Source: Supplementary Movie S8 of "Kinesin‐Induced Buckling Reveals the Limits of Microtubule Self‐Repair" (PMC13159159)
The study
The authors use purified proteins to examine how microtubules respond to bending and motor action, and whether free tubulin from solution affects their integrity. There are no cells in this assay.

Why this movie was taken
It belongs to the in vitro buckling assay with 5 µM free tubulin. Capped microtubules made from calf-brain tubulin are anchored to glass at their minus end by a biotinylated seed, while surface-bound human kinesin-1 with ATP pushes on the shaft. Magenta is fluorescent tubulin in the microtubules; seeds and end caps carry more label (40%) than the GDP lattice between them (12%). The free tubulin is unlabelled and kinesin is not displayed. The file appears to join clips with different fields and magnifications: the first frame has a 2 µm scale bar, the last a 5 µm bar. Printed clocks read 0.0 s in the first frame and 480.6 s in the last; the clock may restart between clips. Methods give 0.6 s per frame; playback is 20 fps.

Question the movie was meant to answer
What happens over time to the shape and integrity of anchored, motor-driven microtubules when free tubulin is available?

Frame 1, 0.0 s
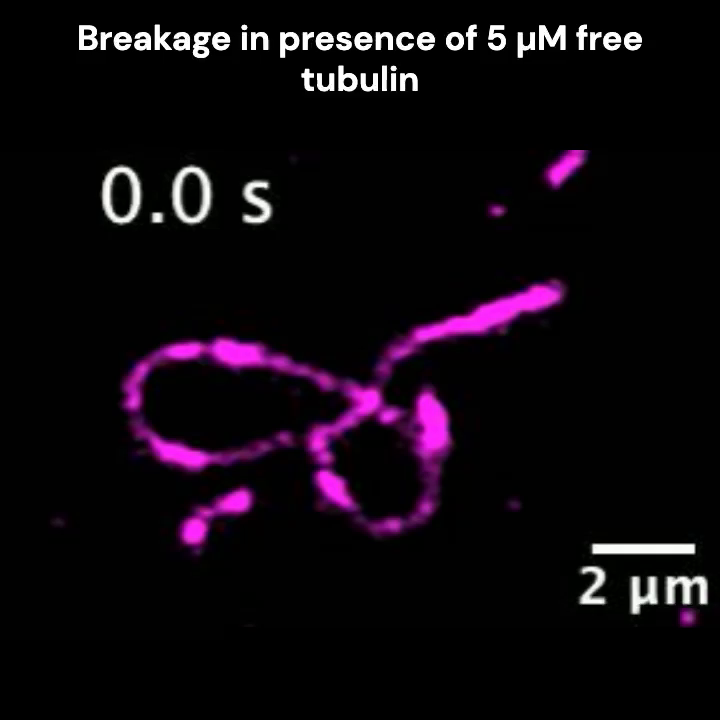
In this assay, purified microtubules are pushed into bends by motors. Each has a GDP-tubulin shaft, kept from depolymerizing by an end cap and held to the glass at its minus end by a seed. Surface-bound kinesin-1 steps toward the plus end, so it drives the shaft minus end first, toward its own anchor. Because the anchor cannot move, the shaft is compressed and buckles. Bending strains contacts between tubulin dimers; if the shaft breaks, it exposes GDP lattice without a cap, which is known to depolymerize readily. The experiment asks whether 5 µM free tubulin changes that outcome, possibly by filling lattice defects. Such incorporation would be invisible here, because the free tubulin is unlabelled.

The microtubules are already strongly buckled at clock zero. Dim, sparsely labelled lattice curves through two loops roughly 2.5 to 5 µm across, with bends of about 1 µm radius, far tighter than thermal motion would normally give a stiff microtubule. The heavily labelled stretches are probably seeds or caps, although overlapping filaments could add signal. The crossings leave the number of microtubules and their polarity uncertain. A faint gap near the loops' junction could be damage or merely weak labelling, so one frame cannot establish breakage.

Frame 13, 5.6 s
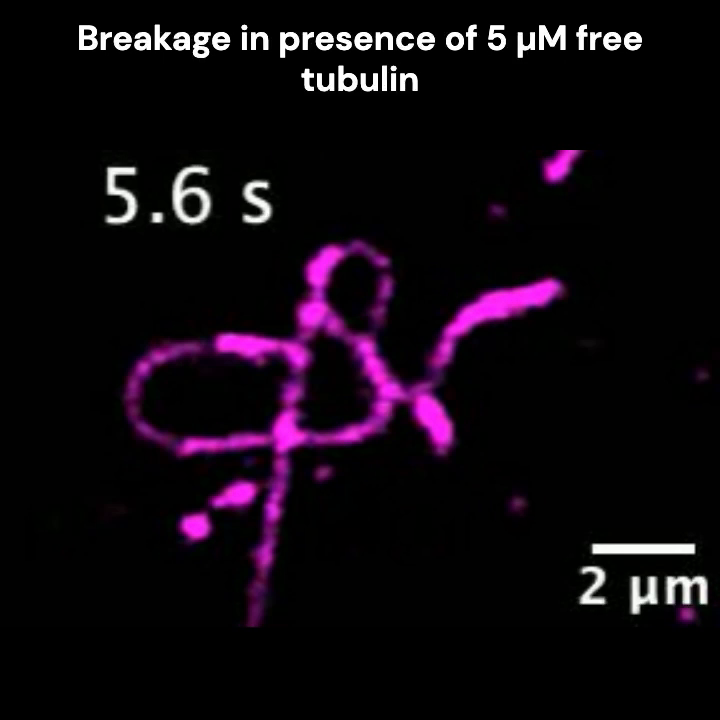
Kinesin keeps feeding lattice through the bends, so the tangle is reshaped within seconds. Labelled patches appear to slide around the large loop at roughly 1 µm/s while its outline stays nearly in place, which suggests that the shaft is threading along a motor-guided path. The smaller loop opens into a free tail and disappears by 3.5 s. A labelled mark moves along with the retreating tail, which favours transport over depolymerization.

Beside the heavily labelled stretch that stays put, probably the anchored seed, the shaft buckles into a hairpin about 0.6 µm in radius by 3.5 s. A second microtubule also glides in and crosses the large loop at about 1 µm/s, a speed typical of kinesin-1 and far too fast for tubulin addition.

By 5.6 s the hairpin no longer leads directly to the seed, and the large loop's upper arm follows a new path. The shaft may have snapped or simply been rearranged, as the crossings hide its continuity. No sustained shortening from a new end is evident.

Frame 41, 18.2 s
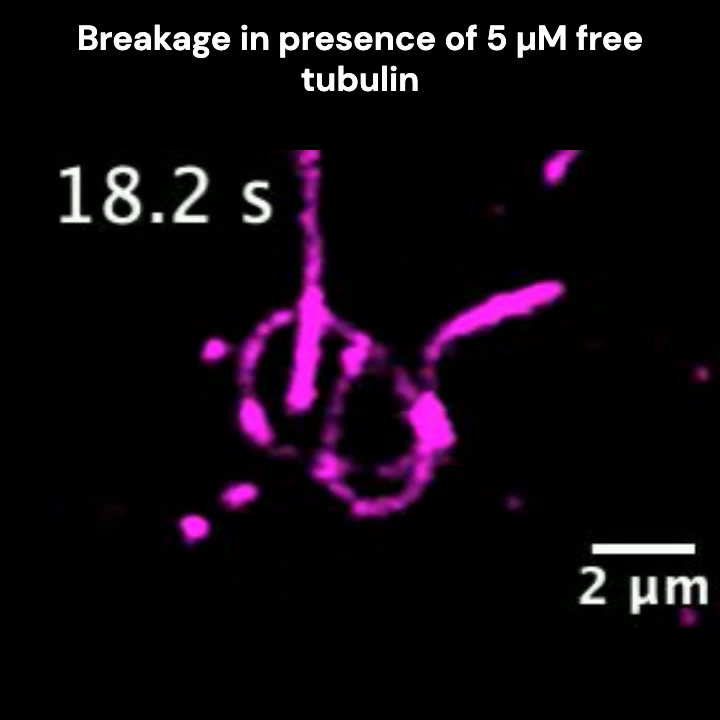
Kinesin now unthreads the large loop, and the shaft's free tail follows it out. By 7.0 s the upper arm ends freely: the tail that left the smaller loop has probably threaded on through the crossing. It then retreats around the loop at about 1 µm/s and is gone from there by 14.7 s. A heavily labelled piece about 0.5 µm long stays where that arm lay, unmoved through 18.2 s. The arm showed a bright blob at the same place from clock zero, even while other labelled marks slid past, so this is most likely a surface-bound piece that the departing shaft uncovered, not a fragment that has just snapped off.

The shaft collects into a new loop 2–3 µm across beside another fixed, heavily labelled patch, either a seed or a second surface-bound piece. The top hairpin empties by 16.8 s while another heavily labelled stretch glides out and curls away.

The second microtubule exits last by a heavily labelled end about 2 µm long. Kinesin drives the minus end first, so this is probably its plus-end cap. No break is needed to explain this interval; motion at motor speed accounts for the changes.

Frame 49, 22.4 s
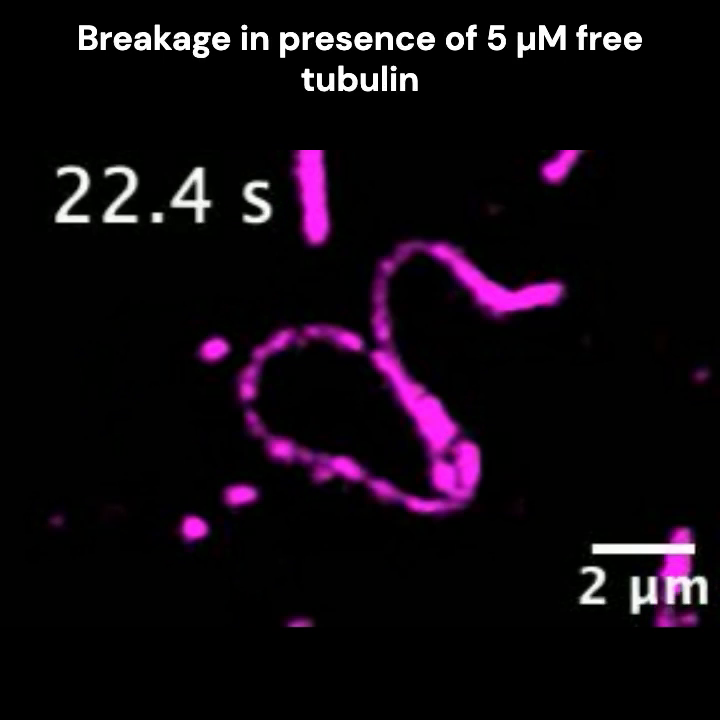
Kinesin is now compressing the shaft against its anchor, and the buckle beside the seed regrows. One tip of the heavily labelled stretch stays fixed while its other end is pushed sideways. By 22.4 s this stretch has bent by roughly 60°, and the dim lattice beyond it arches into a hairpin about 0.6 µm in radius. This strengthens its identification as the anchored seed. The central patch is therefore less likely to be this shaft's anchor; tightly folded strands now lie beside it and may add to its signal.

The two neighbouring loops merge into one long loop. Heavily labelled stretches appear to move along its lower side toward a fold less than 1 µm across, probably by continued motor-driven threading.

A gap on the loop at 20.3 s does not persist, so weak labelling or focus fits better than breakage. A narrow gap near the hairpin's base at 22.4 s could be a break, but no progressive shortening is evident from it yet.

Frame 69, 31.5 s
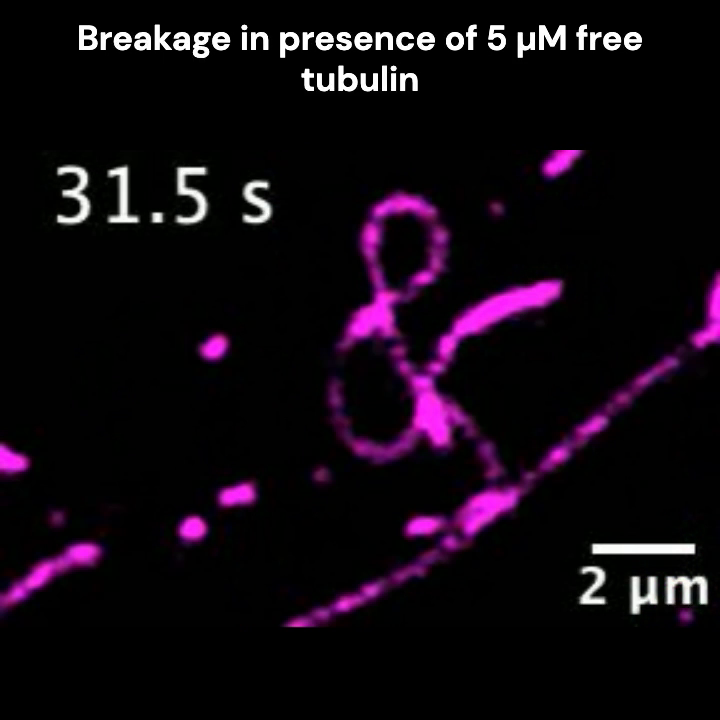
Kinesin drives the lattice toward the anchored seed, where the slack collects as a figure-eight. A labelled mark travels up the shaft, around the upper loop and probably down to the crossing by 31.5 s, at about 1 µm/s. The free tail follows at a similar speed, keeping its brighter tip, so transport explains its retreat better than depolymerization. This direction supports the seed's identity as the minus-end anchor. As lattice arrives, the seed swings until its inner end faces the opposite way, and a second loop grows to about 3 µm beside it.

The long loop probably opened because its tail slid out past the crossing. The suspected break at the hairpin base is not supported, as the shaft remains connected. The central patch stays fixed after the folded strands clear, so it is probably a separate surface-bound piece rather than just overlap.

Another microtubule glides past at about 1 µm/s with a dim leading end, presumably its minus end. Lacking a visible seed there, it may have broken from its anchor earlier.

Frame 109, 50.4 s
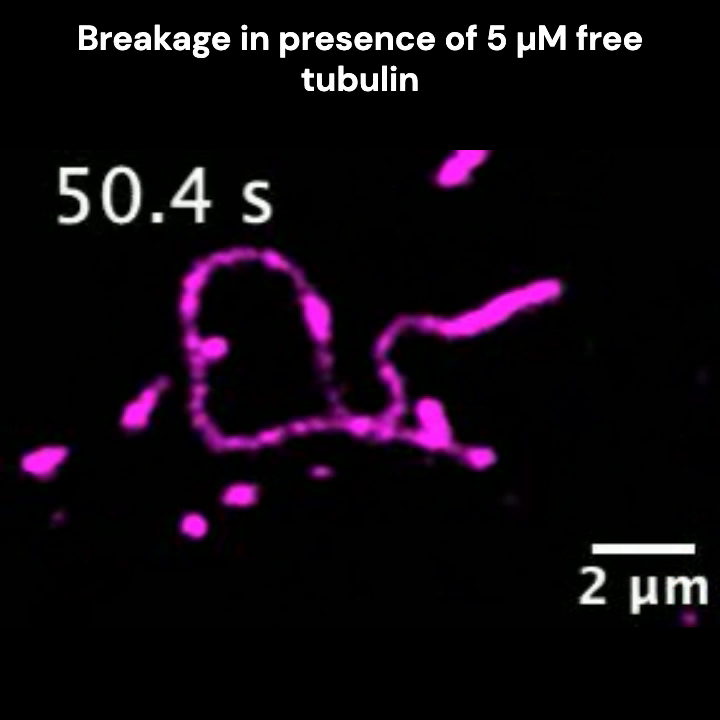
Kinesin runs the anchored microtubule through its figure-eight and piles the shaft into a new buckle, apparently without lasting breakage. The brighter tail tip rounds the upper loop by 37.1 s, then trails along the lower one at roughly 1 µm/s, reaching the central patch by 50.4 s.

From 40.6 to 46.2 s the shaft looks severed from its seed, but both sides fade gradually into the gap. The slack probably arched off the glass and out of focus. By 48.3 s lattice links the seed to the far loop again, and the shaft opens enough to be followed all the way to its tail: about 18 µm beyond the seed. A single continuous shaft of this length, still ending in the same bright tip, fits poorly with depolymerization of a broken one.

Two other microtubules glide past in line at about 1 µm/s. The first, nearly 5 µm long, lacks an obvious heavily labelled cap; the second trails one. They may be pieces of one broken microtubule. The first shows no clear shortening from 35.0 to 40.6 s, too brief to credit free tubulin.

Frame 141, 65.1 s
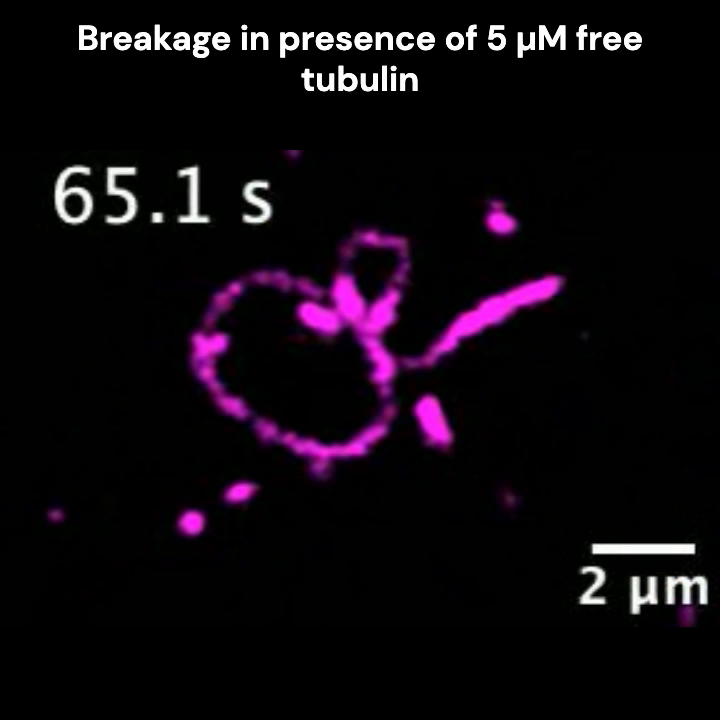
Kinesin keeps driving the anchored shaft toward its seed, and the slack collapses and re-forms as new loops. A labelled mark on the loop advances toward the crossing, while the brighter tail tip withdraws from beside the central patch and follows the old path round to the far side, both at roughly 1 µm/s.

At 56.0–57.4 s the seed again looks severed, its inner end fading into a gap. By 59.5 s labelled lattice bridges this gap, and by 65.1 s a loop about 3.5 µm wide and a smaller one together trace roughly 16 µm, much as before. Incorporation of unlabelled free tubulin could not restore this signal, so slack lifting out of focus fits better than breakage and repair. The thin link at 65.1 s follows a different route from that at 63.0 s, so a late snap remains possible.

Short, heavily labelled pieces also glide through the tangle, probably stabilized fragments; their survival says little about GDP lattice.

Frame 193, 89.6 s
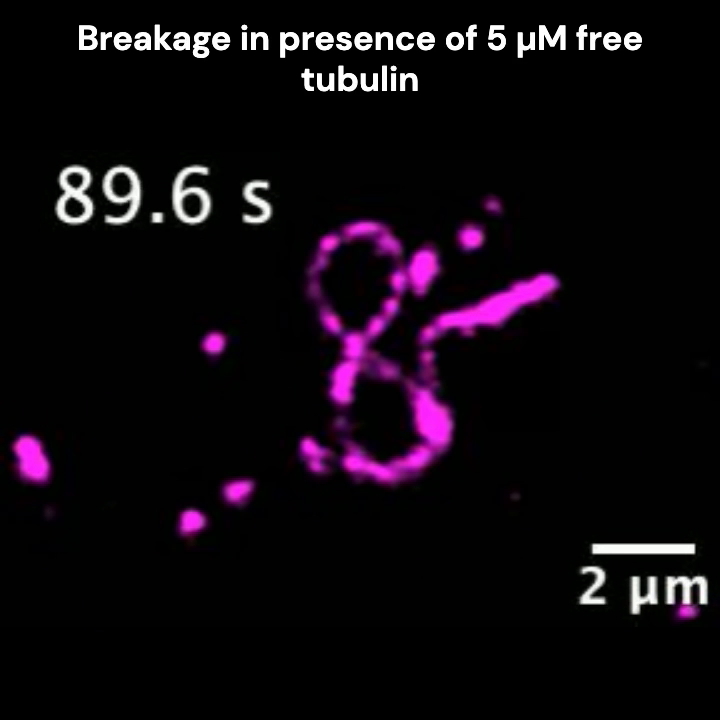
Kinesin keeps running the anchored shaft through its loops, and the shaft still shows no lasting break. At 68.6 s lattice joins the seed to the tangle past the central patch, so the late snap left open at 65.1 s is not supported. The large loop's upper arm has withdrawn into a free, bright-tipped tail, which slides back along the old path at roughly 1 µm/s. By 72.8 s the shaft is packed into a compact tangle.

By 78.4 s a loop almost 4 µm wide again occupies the old outline. Either the slack buckled outward or a tail re-entered; the overlaps hide which strand moved. It collapses again by 89.6 s into a figure-eight tracing roughly 15 µm, with overlapping strands hiding some of the length. That argues against extensive depolymerization, but cannot show whether free tubulin repaired bent lattice.

A small spot on the emptied path stays put, as it has since the recording began, so it is surface-bound material rather than a piece this shaft has just shed. Faint gaps in the lower loop are not yet convincing breaks.

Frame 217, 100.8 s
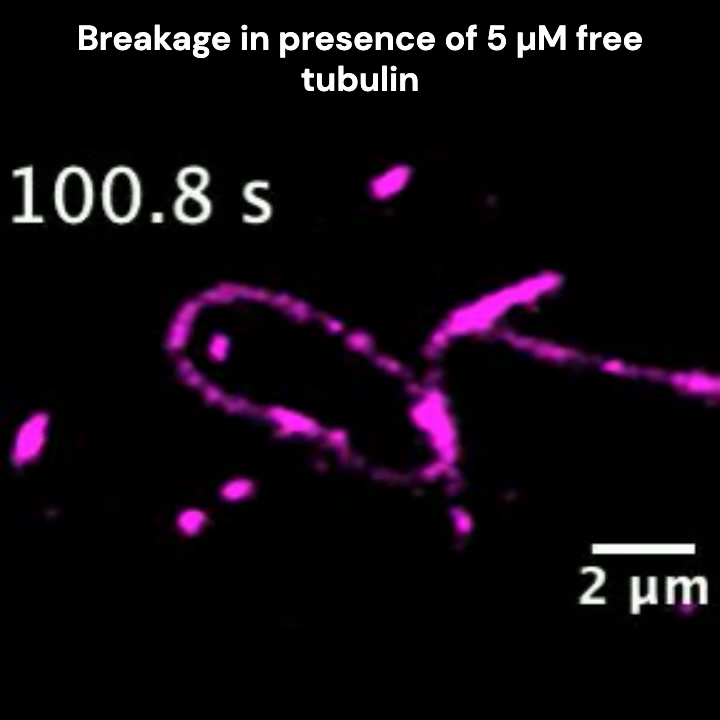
Kinesin packs more lattice into the upper loop until the buckle shifts into a different shape. The seed's inner end swings against this loop by 91.0 s, and by 93.1–95.2 s doubled strands show slack, probably including the tail, threading inside it.

At 96.6 s the loop looks cut open, with two arms and a faded seed link. By 98.7 s it reappears as a long loop leaning away from the seed. Its faint lower side becomes clear by 100.8 s, while a labelled mark appears to travel along it at about 1 µm/s. The link is visible again, and the traced shaft is still about 14–15 µm. Slack arching off the glass and falling over fits better than breakage and repair, although a local snap hidden by crossings remains possible.

A heavily labelled piece glides in and stalls above the tangle from about 95 s, probably snagged on the surface. Another microtubule, dim end first, reaches the seed at roughly 0.8 µm/s, so the crossing there now obscures continuity.

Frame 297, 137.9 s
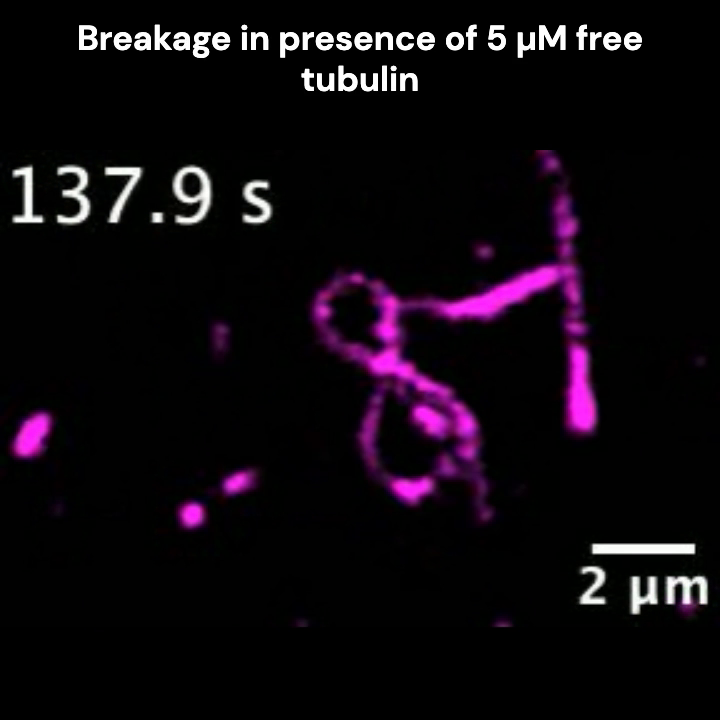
The anchored shaft seems to pull away from the glass beside its seed for several seconds, then is recaptured by kinesin and buckled again. At 106.4 s it can be followed around a broad S to its free tail, about 18 µm beyond the seed. By 112.0–113.4 s the buckle has swept outward past the edge of view, and the seed, now straight as if unloaded, ends in a short, tapered stub. The tail follows the same path out at roughly 1 µm/s, so at least this part stays on the motors, and by 119.0 s only its last 2–3 µm remains.

A severed piece would glide off in just this way, so this is the strongest candidate for a complete break so far. Yet at 121.1 s an arc about 6 µm long extends from the seed again, and at 130.2 s the shaft lies in view from seed to tail, once more measuring about 18 µm. Regrowth could not be that fast, and unlabelled tubulin would not show. The tail then slides in at about 1 µm/s and a figure-eight re-forms. Slack arching off the glass and re-landing therefore fits best, although another microtubule replacing a snapped shaft is not excluded.

Another microtubule glides in at about 0.7 µm/s, heavily labelled end first. Since kinesin drives the minus end first, that end is probably a seed detached from the glass.

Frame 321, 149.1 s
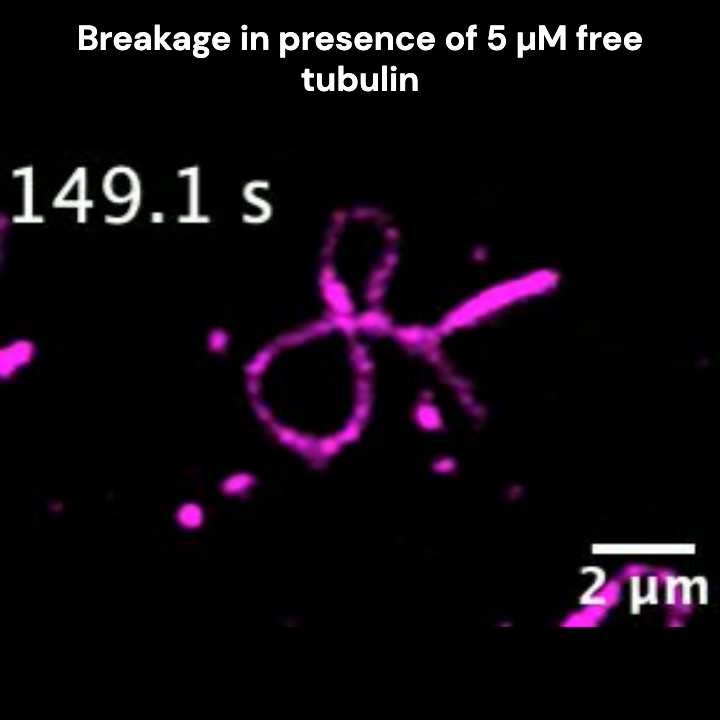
Kinesin keeps threading the anchored shaft toward its seed, and this interval gives better evidence that the shaft is intact. The upper loop swells and then collapses into a long loop by 143.5 s. At 145.6 s the seed seems to end in a blurred, faint strand, but by 147.0 s a hairpin links it back to the tangle. A labelled mark meanwhile travels around the lower loop and passes into this growing hairpin at about 1 µm/s, as expected if both belong to one continuous shaft. The free tail withdraws along its old arc at a similar speed. The traced length is now roughly 17–18 µm, so the earlier, shorter values probably missed overlapping strands rather than recording loss.

The second microtubule glides past the anchored seed, then swings around near the edge of view. Its heavily labelled leading end largely stalls from 143.5 s while its tail keeps arriving, and by 149.1 s its dim lattice arches beside it. This detached seed has probably caught on the glass again, turning gliding into compression.

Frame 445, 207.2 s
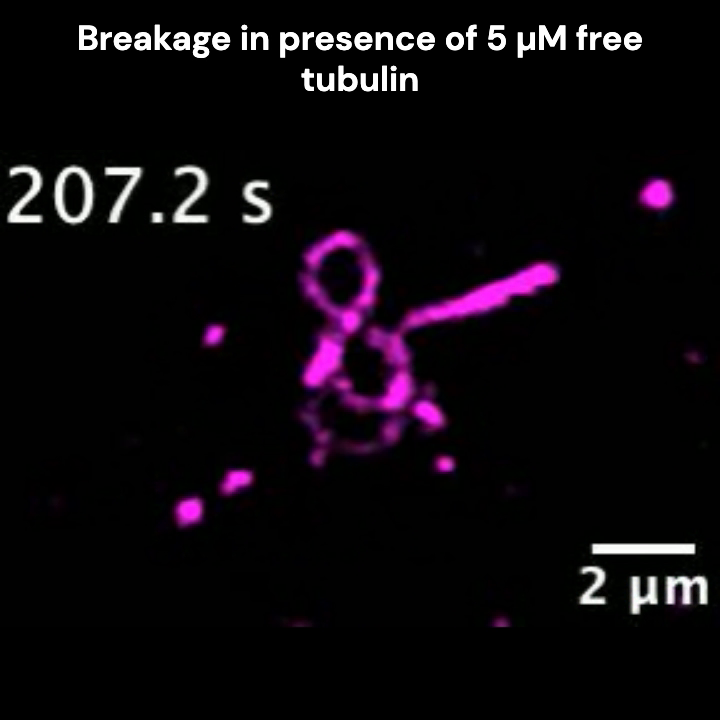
Kinesin keeps recycling the anchored shaft's slack through new buckles, and the shaft stays in one piece. It opens by 168.0 s into one long loop, tightens into a figure-eight by 179.2 s, then opens again into a loop with a free tail by 188.3 s. Twice, at 171.5 s and at 193.9–196.0 s, it spreads enough to be followed from seed to tail, measuring about 16–17 µm beyond the seed. That is close to its earlier length, arguing against substantial lattice loss.

At 197.4 s gaps near the seed and below the loop make the outer strand look severed. It is simply the tail, lying on the path the intact shaft occupied 1.4 s before and withdrawing along it, and by 199.5 s lattice again joins seed and loops. By 207.2 s the tail has been drawn in, and the seed joins a compact tangle of bends under 1 µm in radius, where overlap hides part of the length. Minutes of tight bending have thus not broken this shaft, though hidden lattice damage cannot be judged.

The second microtubule's caught seed barely moves through 168.0 s, then glides away by 171.5 s, so its anchorage was only temporary.

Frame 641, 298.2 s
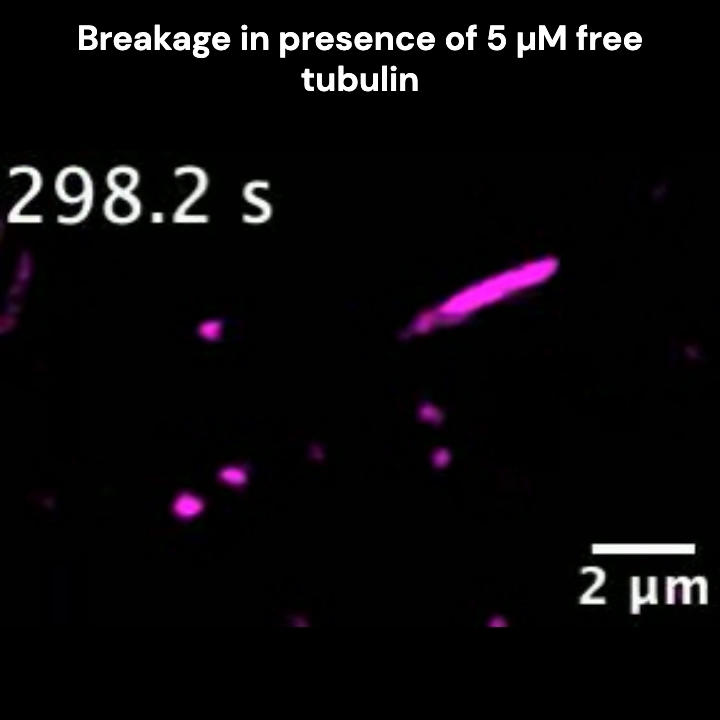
The anchored shaft now breaks, probably twice. At 214.2 s a bundle of strands projects from the tangle past the central patch, although nothing has glided in. By 216.3 s a dim strand about 3 µm long is parted from the loop by a narrow gap, and kinesin then carries it away at roughly 1 µm/s, out of view by 221.9 s. What stays on the seed is shorter: about 9–10 µm beyond it at 216.3 s, and still so at 247.8–249.9 s, against 16–17 µm before. A piece of the plus-end side has therefore probably snapped off; more lattice is missing than the visible strand contains, so it may have been folded, or some may have depolymerized.

Other microtubules, some heavily labelled end first, cross the tangle from 218 to 242 s, but the shortened shaft keeps buckling. At 249.9 s it still runs from the seed in an unbroken S. By 252.0 s lattice juts beyond the bend beside the seed, and the whole strand then slides through at about 1 µm/s, its tail clearing the seed by 257.6 s. This fits a second snap 1–1.5 µm from the seed, with the new minus end leading.

Only a tapered stub remains from 257.6 to 298.2 s, over 40 s, far longer than the earlier disappearance, so lift-off fits poorly. The stub shortens by at most about 0.6 µm, some of it perhaps fading, and regrowth from unlabelled tubulin would be invisible. A dim loop near the edge of view may be the lost piece or another microtubule.

